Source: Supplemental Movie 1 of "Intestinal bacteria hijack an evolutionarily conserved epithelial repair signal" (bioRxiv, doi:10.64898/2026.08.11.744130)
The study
The authors study purines released by dying gut epithelial cells, how gut bacteria use them, and whether one of them, hypoxanthine, has any effect on epithelial repair in several animals. One test uses laser wounds in living Drosophila embryos.

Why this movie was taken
It compares wounds in two embryos side by side. Left, "Control" (vehicle-injected according to the text); right, "Hypoxanthine" (10 µM), injected into the space around the embryo just before wounding. The ventral epithelium was wounded with a 355 nm pulsed laser. The greyscale signal is most likely mCherry-Moesin, which binds actin and is driven in the epithelium by e22c-GAL4; the movie itself does not name the marker. Methods: confocal, 40x oil objective, 10 µm deep Z-stacks every minute. The printed clock runs from 0 to 60 min. Scale bar 20 µm. The frames are labelled "E15"; the methods say stage 14 embryos, and the meaning of the label is not explained.

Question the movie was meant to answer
How does the wound area change over the hour in each embryo, and do the two embryos differ?

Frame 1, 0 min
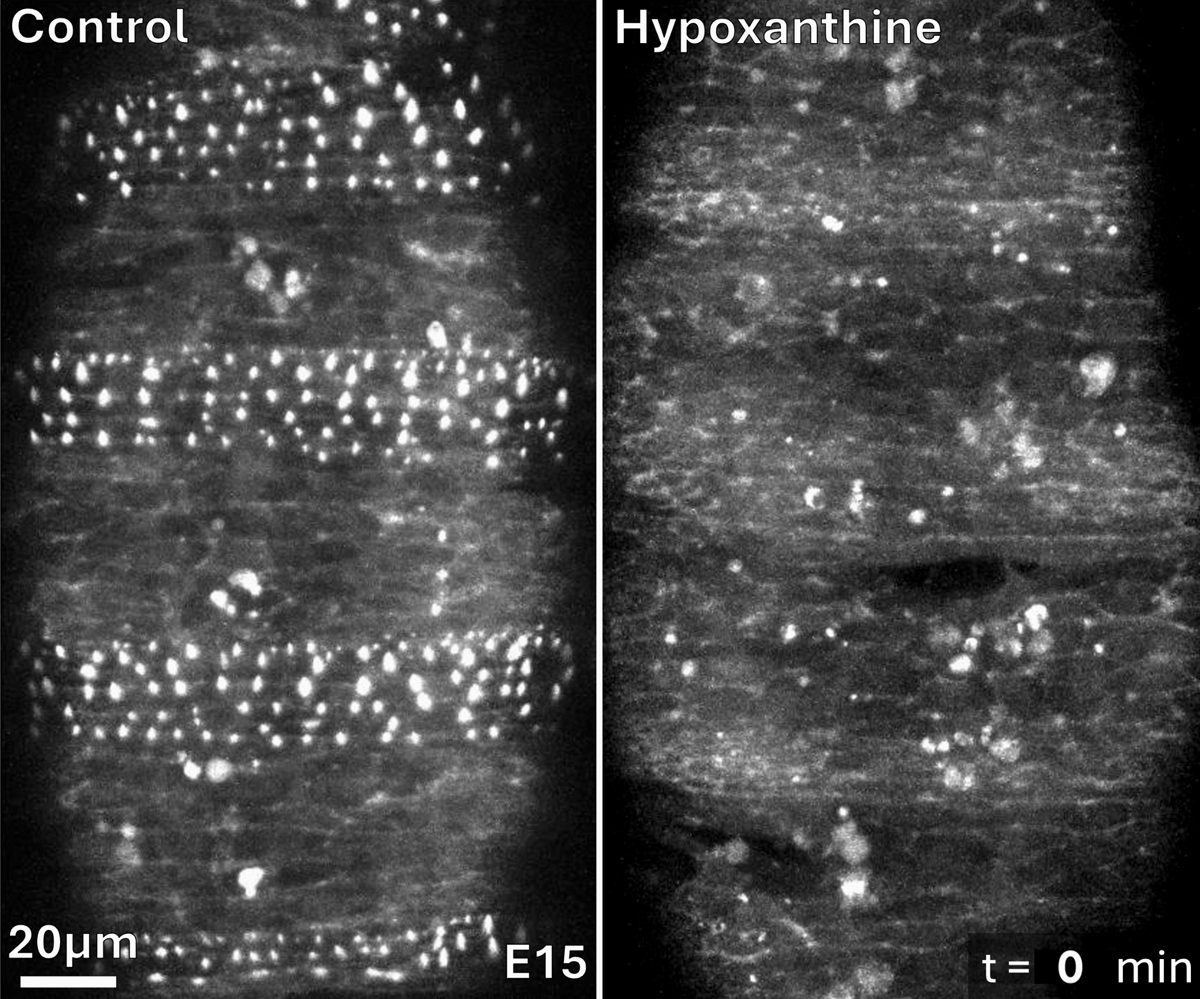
The ventral epidermis of a late Drosophila embryo is a single sheet of cells that secretes the larval cuticle and seals the body. In such embryos, laser wounds typically gape as tissue tension is released. Cells at the edge then assemble a contractile actomyosin cable and send out protrusions that draw and zip the hole shut, largely without cell division. The experiment asks whether extracellular hypoxanthine changes that closure. The probable reporter, mCherry-Moesin, would show actin cables and protrusions as bright structures.

Neither embryo yet shows an unmistakable wound. The control epidermis is patterning its segments: dense actin bundles, the denticle precursors, form multi-row belts separated by smooth cells. The hypoxanthine embryo has only scattered puncta and faint transverse lines, so it may be younger or imaged at a different depth; either would complicate a comparison of healing. Its dark transverse slit lacks a bright actin rim and is probably a segmental groove, since a similar dark cleft lies about one segment away, but a fresh wound cannot be excluded. The rounded, vesicle-filled clusters in both embryos, present before any clear wound response, are probably hemocytes carrying engulfed labelled debris, or dying cells themselves.

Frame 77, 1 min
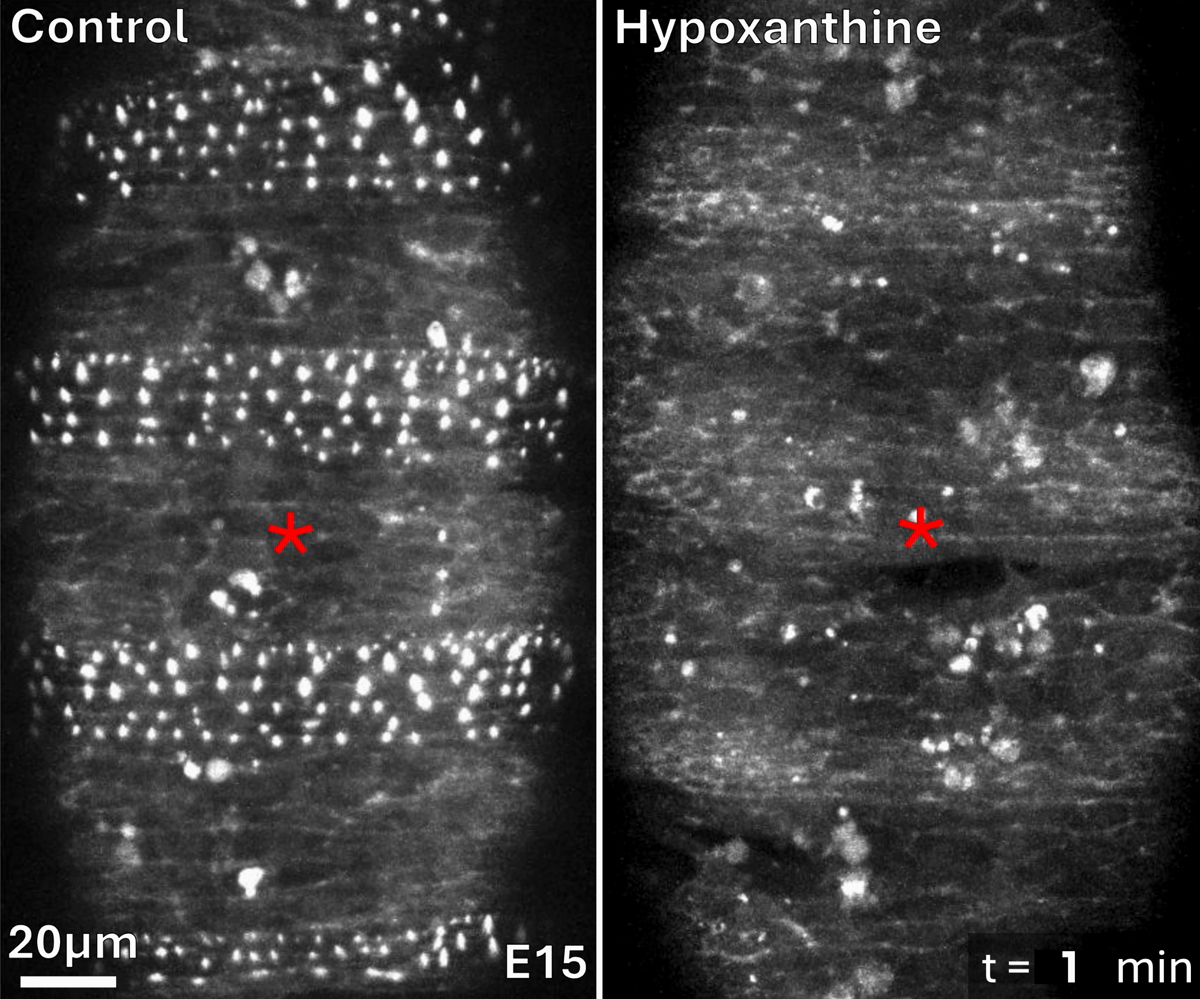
Nothing about the living tissue can be read from this minute, because the 1 min picture is the 0 min picture shown again slightly dimmer in both embryos. The unchanged denticle precursors, smooth cells and vesicle-filled clusters therefore do not show that the epidermis held still, only that both sheets were intact at the start.

The added asterisks probably mark where the laser will strike. In the control, the target lies among smooth cells between two denticle belts. In the hypoxanthine embryo it lies just beside the dark slit, which was there before the mark, so the slit is more likely a groove than a laser wound. A wound there could merge with the fold, where tension and cell shape may differ from flat epidermis, so its apparent area could partly reflect local anatomy rather than hypoxanthine. The head end of neither embryo is marked. I call the target's side of the slit 'front' and the opposite side 'rear', the same way in both embryos, without knowing which is anterior.

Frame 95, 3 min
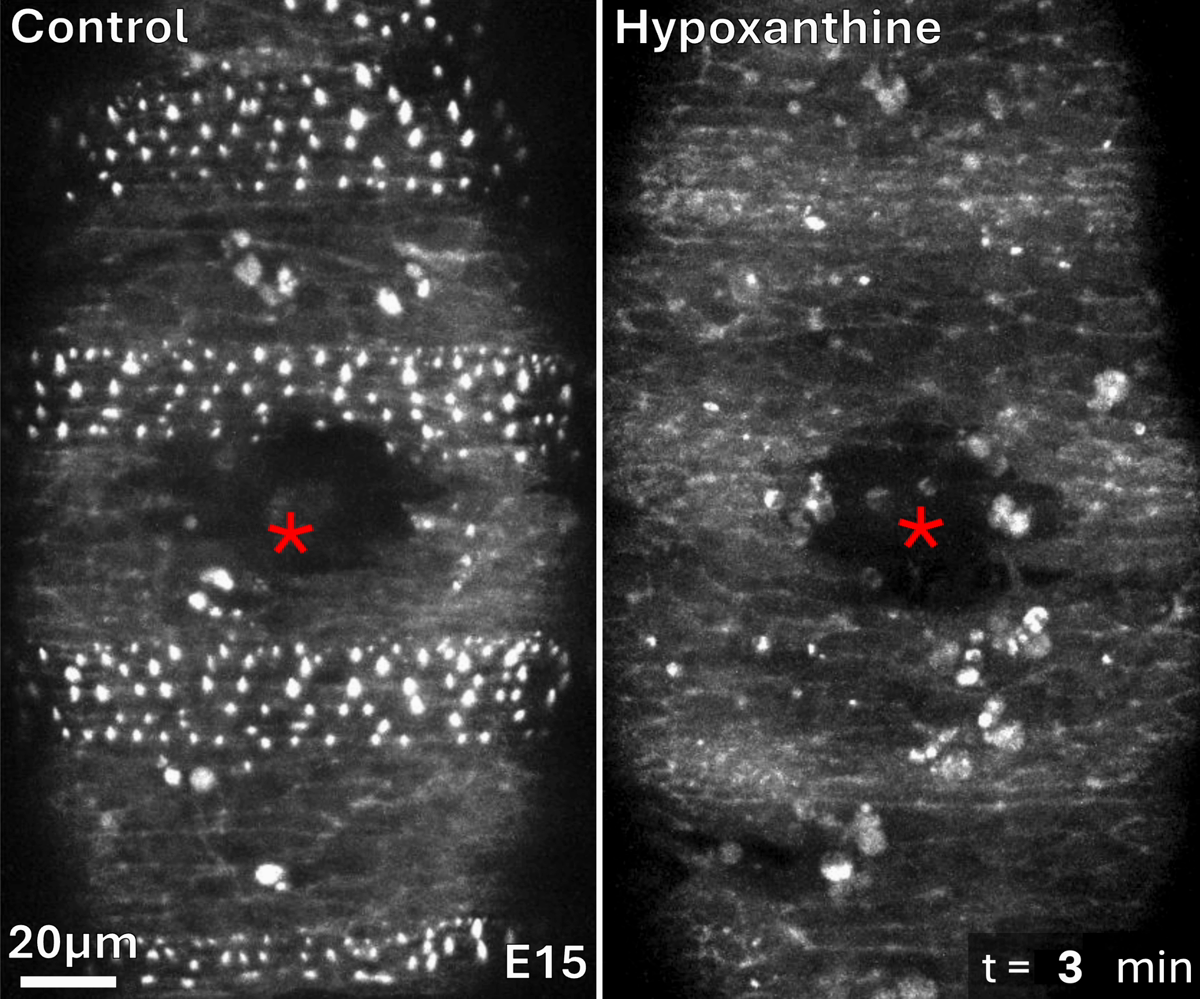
Both epidermal sheets have been cut and are springing open. By 2 min, before either hole is dark, the tissue on the two flanks of the target has already moved about 8 µm apart in the control and 11 µm in the hypoxanthine embryo, almost entirely across the body, while cells a segment away shift only 1-2 µm. That outward recoil, fading with distance, is what a tensed sheet does when cells are destroyed, so the laser had probably fired by then. The doubled denticle precursors beside the control target fit tissue moving during the stack.

At 3 min holes tens of micrometres wide appear as the destroyed cells lose their marker and the flanks part a few micrometres further. The control hole reaches the neighbouring denticle belt and disturbs its nearest rows. The hypoxanthine hole opens across the site of the old slit, which stayed narrow until then, so the slit was not the wound. The two holes are roughly similar in size, but this one has incorporated the probable groove. Vesicle-filled cells at its edge and inside it may be hemocytes exposed beneath the sheet; recruitment is not established.

Neither margin yet has a continuous bright actin cable, so this is gaping, not repair, and no hypoxanthine effect can be judged.

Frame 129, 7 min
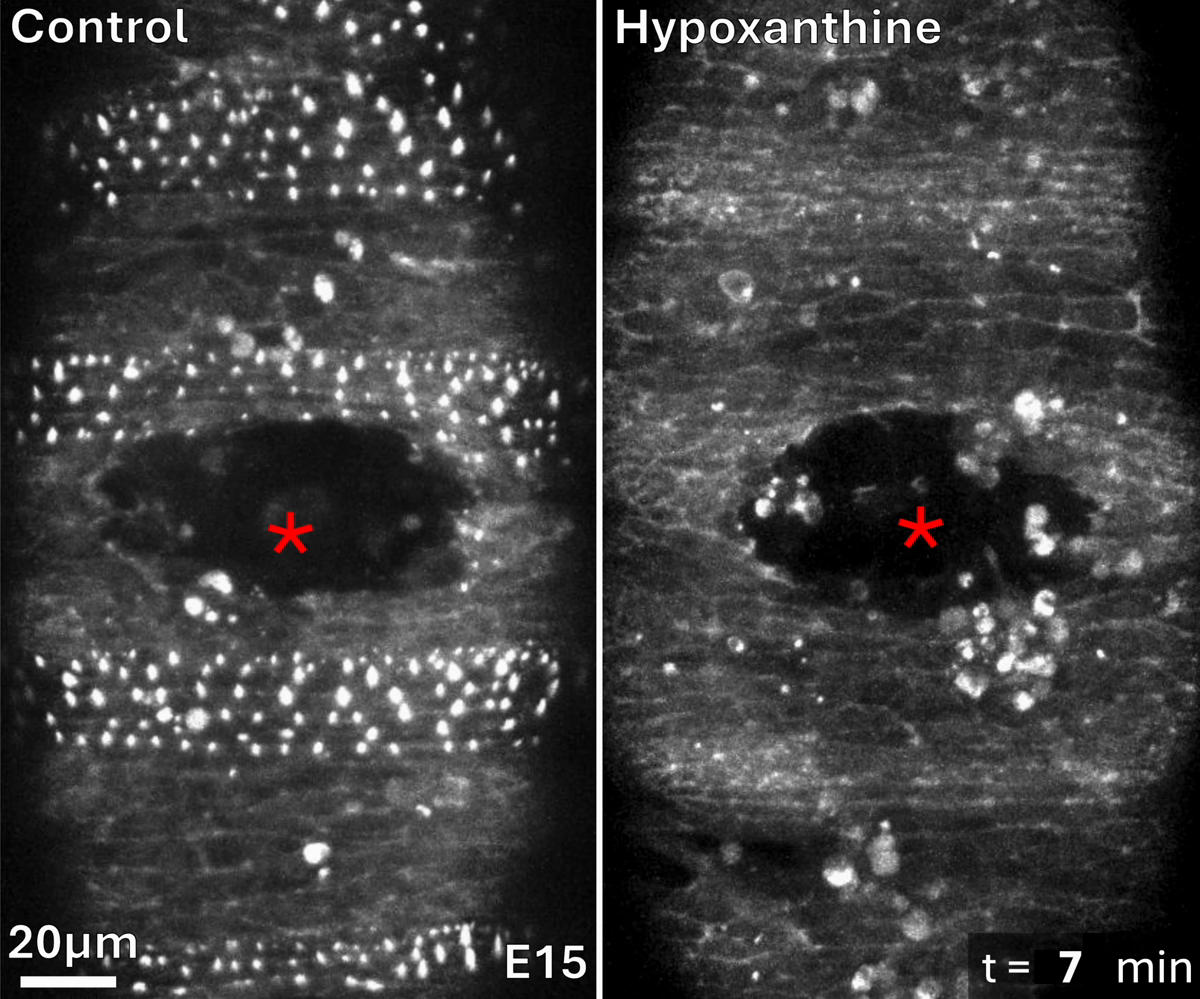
Both wounds are still opening, and wandering cells are now converging on them. The epidermis gapes mostly across the embryo's width, with each hole reaching roughly 75-80 µm by about 40 µm and changing much less along the head-tail axis. Continued tension release probably contributes, as may delayed loss of damaged edge cells, since dim tissue beside the control hole has become clear wound. The margins are sharper, with thin, patchy bright stretches but no convincing continuous actin cable.

The vesicle-filled cells move independently of the sheet. Behind the hypoxanthine wound, a loose string of them gathers into a cluster near the margin, some moving roughly 15 µm in four minutes, and another approaches from the opposite side. In the control, several also move toward the wound. This strengthens their identification as migratory hemocytes, probably drawn by damage signals such as hydrogen peroxide, known to attract fly hemocytes. Their presence in both embryos, and differing starting positions, give no evidence for a hypoxanthine effect.

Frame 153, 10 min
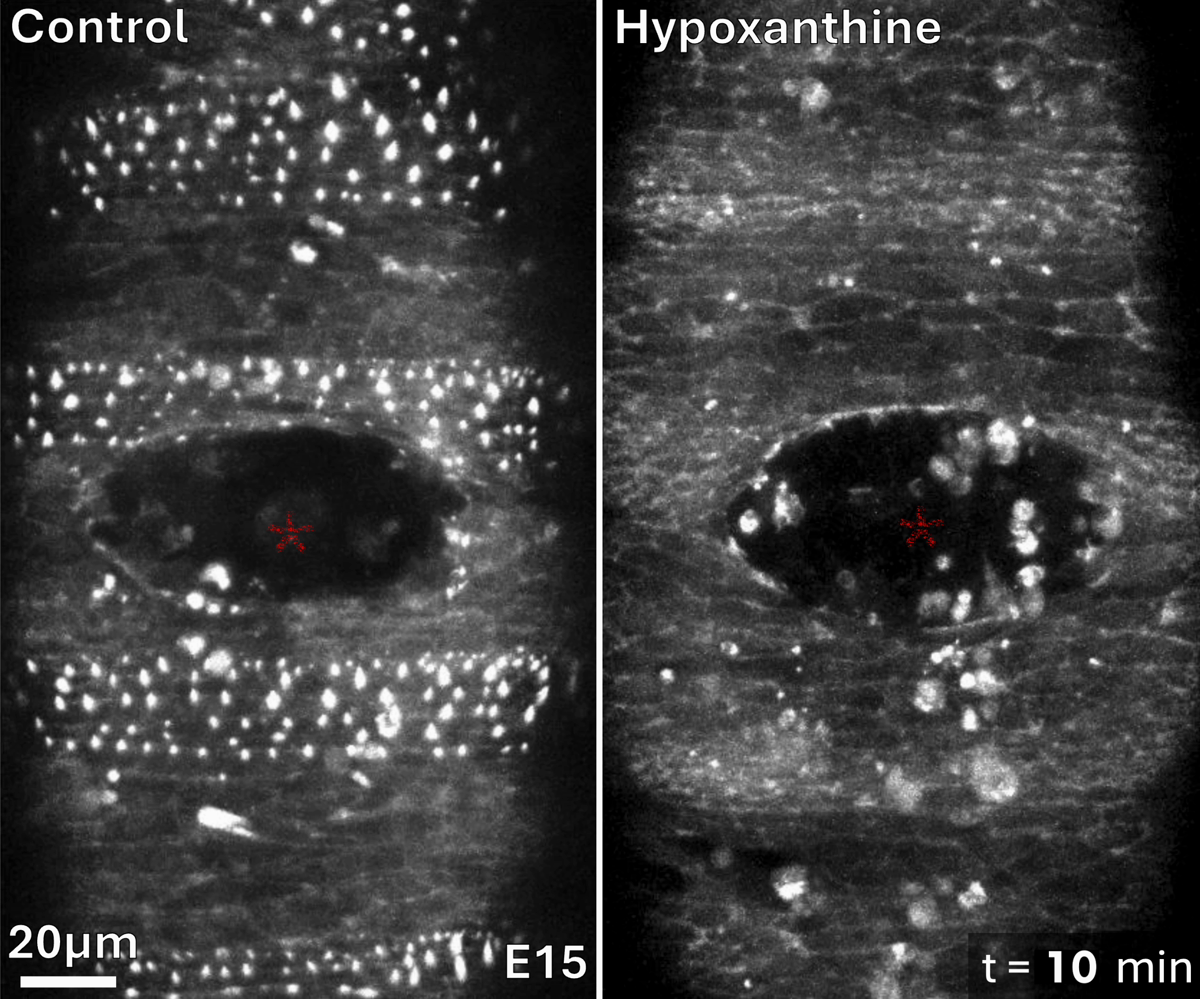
Both epidermal wounds now seem to be shifting from passive gaping to organised repair, as edge cells probably assemble their shared actin cable. Between 8 and 10 min, the ragged margins became smoother, and thin bright lines now trace long arcs of each rim. The rim is most continuous along the front and one end of the hypoxanthine wound, and patchier in the control. A contracting cable would straighten the edge in this way, although a small focus change may also reveal more of it.

Neither hole is clearly closing. The control stays near 77 by 36 µm, while the hypoxanthine wound enlarges slightly, to about 82 by 45 µm, as the tissue indenting its front edge retracts or is lost.

The probable hemocytes keep gathering. The cluster behind the hypoxanthine wound splits, with some cells now inside the opening and the new actin line running between them and those behind. A few more reach the rear of the control wound. The apparently earlier rim may reflect embryo age or anatomy, so hypoxanthine cannot be credited.

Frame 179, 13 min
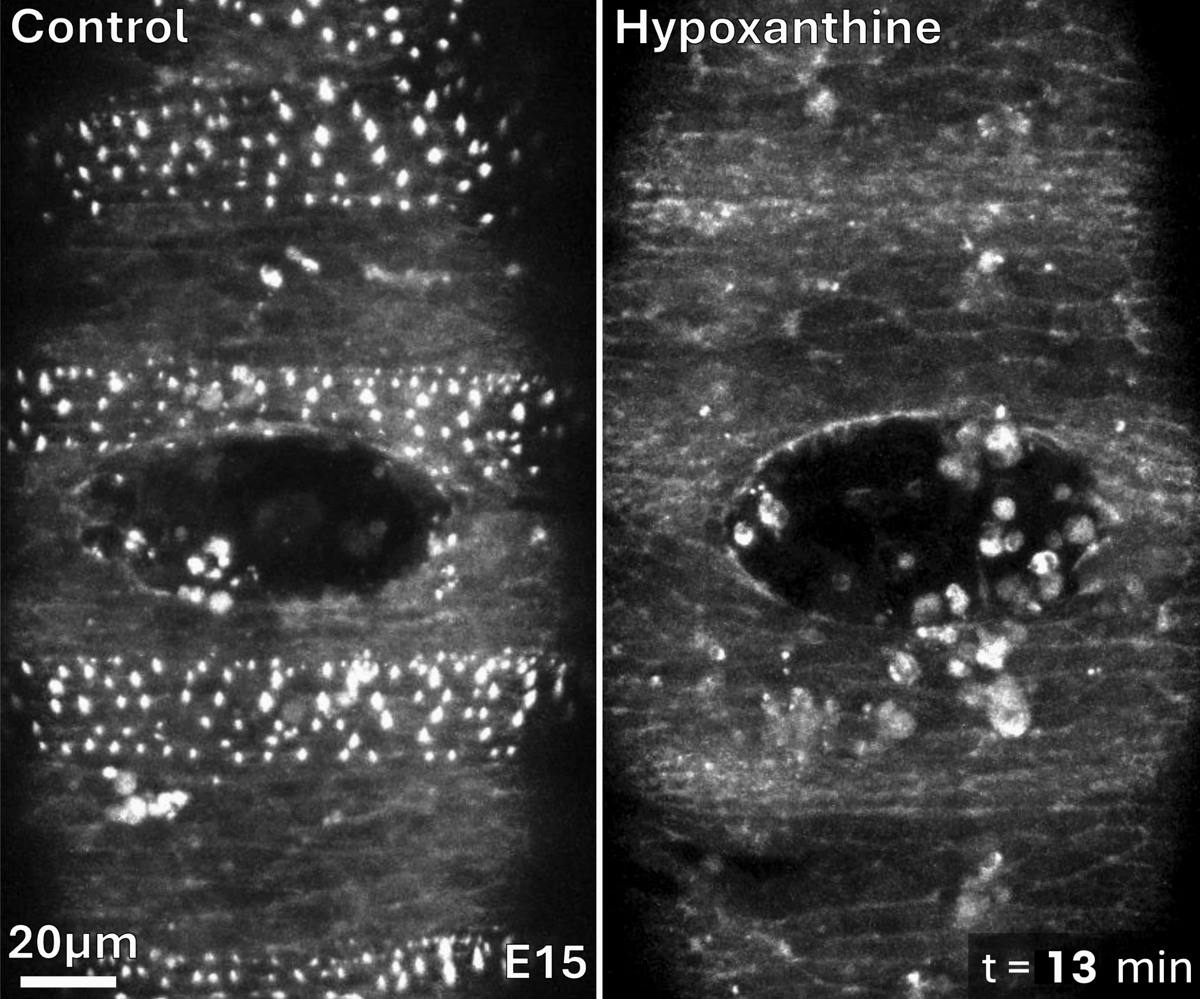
Both wounds have stopped enlarging, probably because tension along the repairing edge now balances the pull of the surrounding epidermis. The control stays near 78 by 35 µm and the hypoxanthine wound near 80 by 43 µm. Any narrowing is only 1-2 µm, too little to call closure. The control's front rim has become a longer, smoother actin line, and the hypoxanthine wound keeps its bright front arc, supporting cable assembly in both. The lead I suggested for the hypoxanthine rim is therefore less distinct.

Probable hemocytes are still the fastest movers. Behind the hypoxanthine wound, two large vesicle-filled cells advance about 14 µm in three minutes while nearby epidermal puncta barely shift. Those already inside separate, so they are crawling individually. In the control, a group crosses from the rear denticle belt to the wound's edge and interior. Another cluster, farther behind, rounds up and moves sideways, so not every cell heads for the wound. Their visibility probably depends on engulfed epidermal marker, so counts cannot compare recruitment.

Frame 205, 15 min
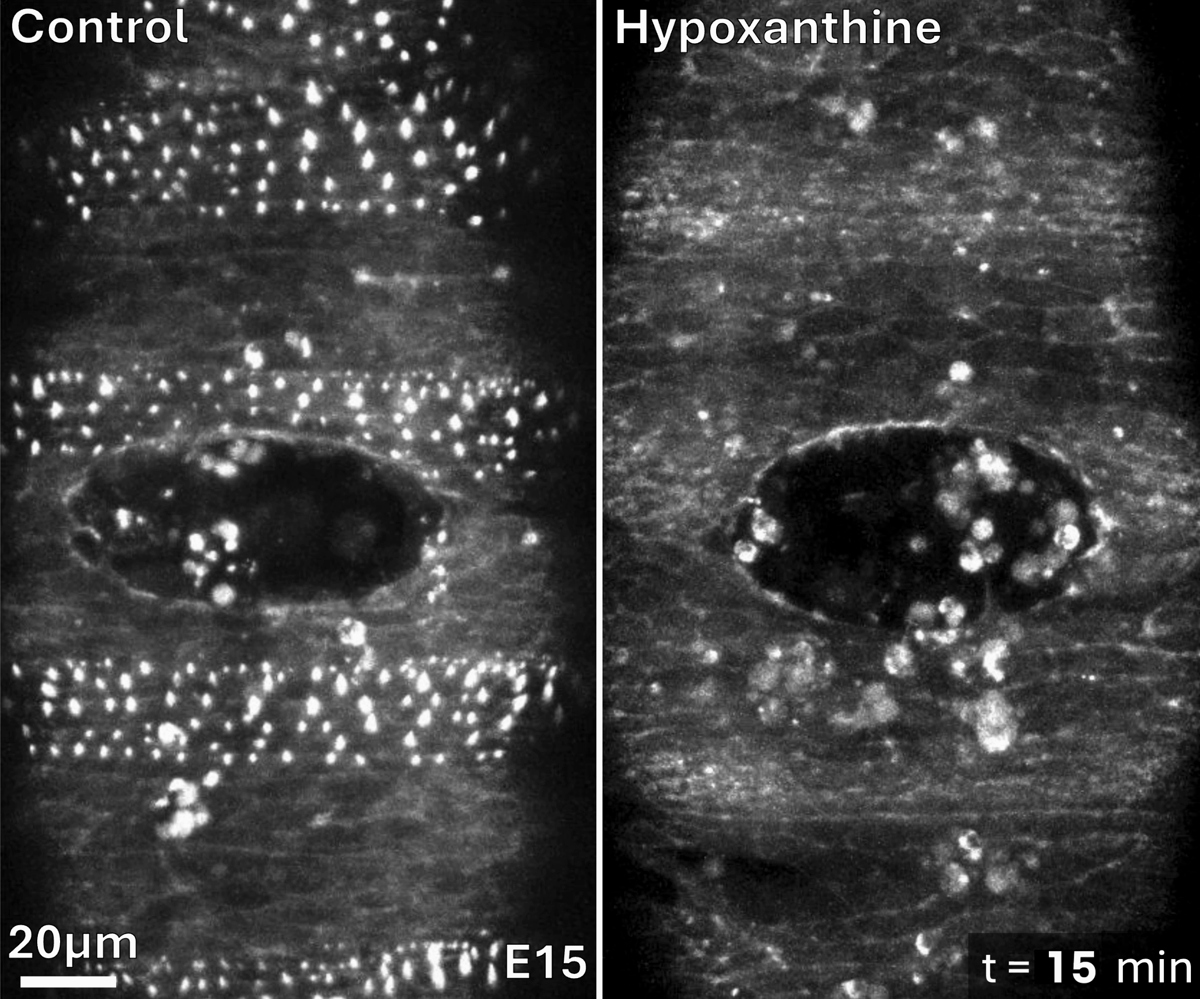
Repair is still in the assembly phase: edge cells are strengthening their actin rim but barely moving the sheet. The control wound holds at about 78 by 36 µm, and the hypoxanthine wound measures about 78 by 42 µm, only 1-2 µm narrower each way. The control's rim now traces more of the opening. The hypoxanthine rim stays bright in front and brightens into small spikes at one end, possibly early protrusions where opposing edges would meet, though zipping is not visible.

Recruitment now draws on cells from both sides of each hole. In the control, a pair in front advances 16-18 µm, another group reaches the front margin, and one approaches from behind. The rear cluster I described as moving sideways now sends cells forward into the denticle belt. One cell ahead of the hypoxanthine wound covers about 24 µm, fast for crawling, so hemolymph flow may help carry it. Large cells just behind that wound mostly stall. Neither embryo shows a clear closure advantage.

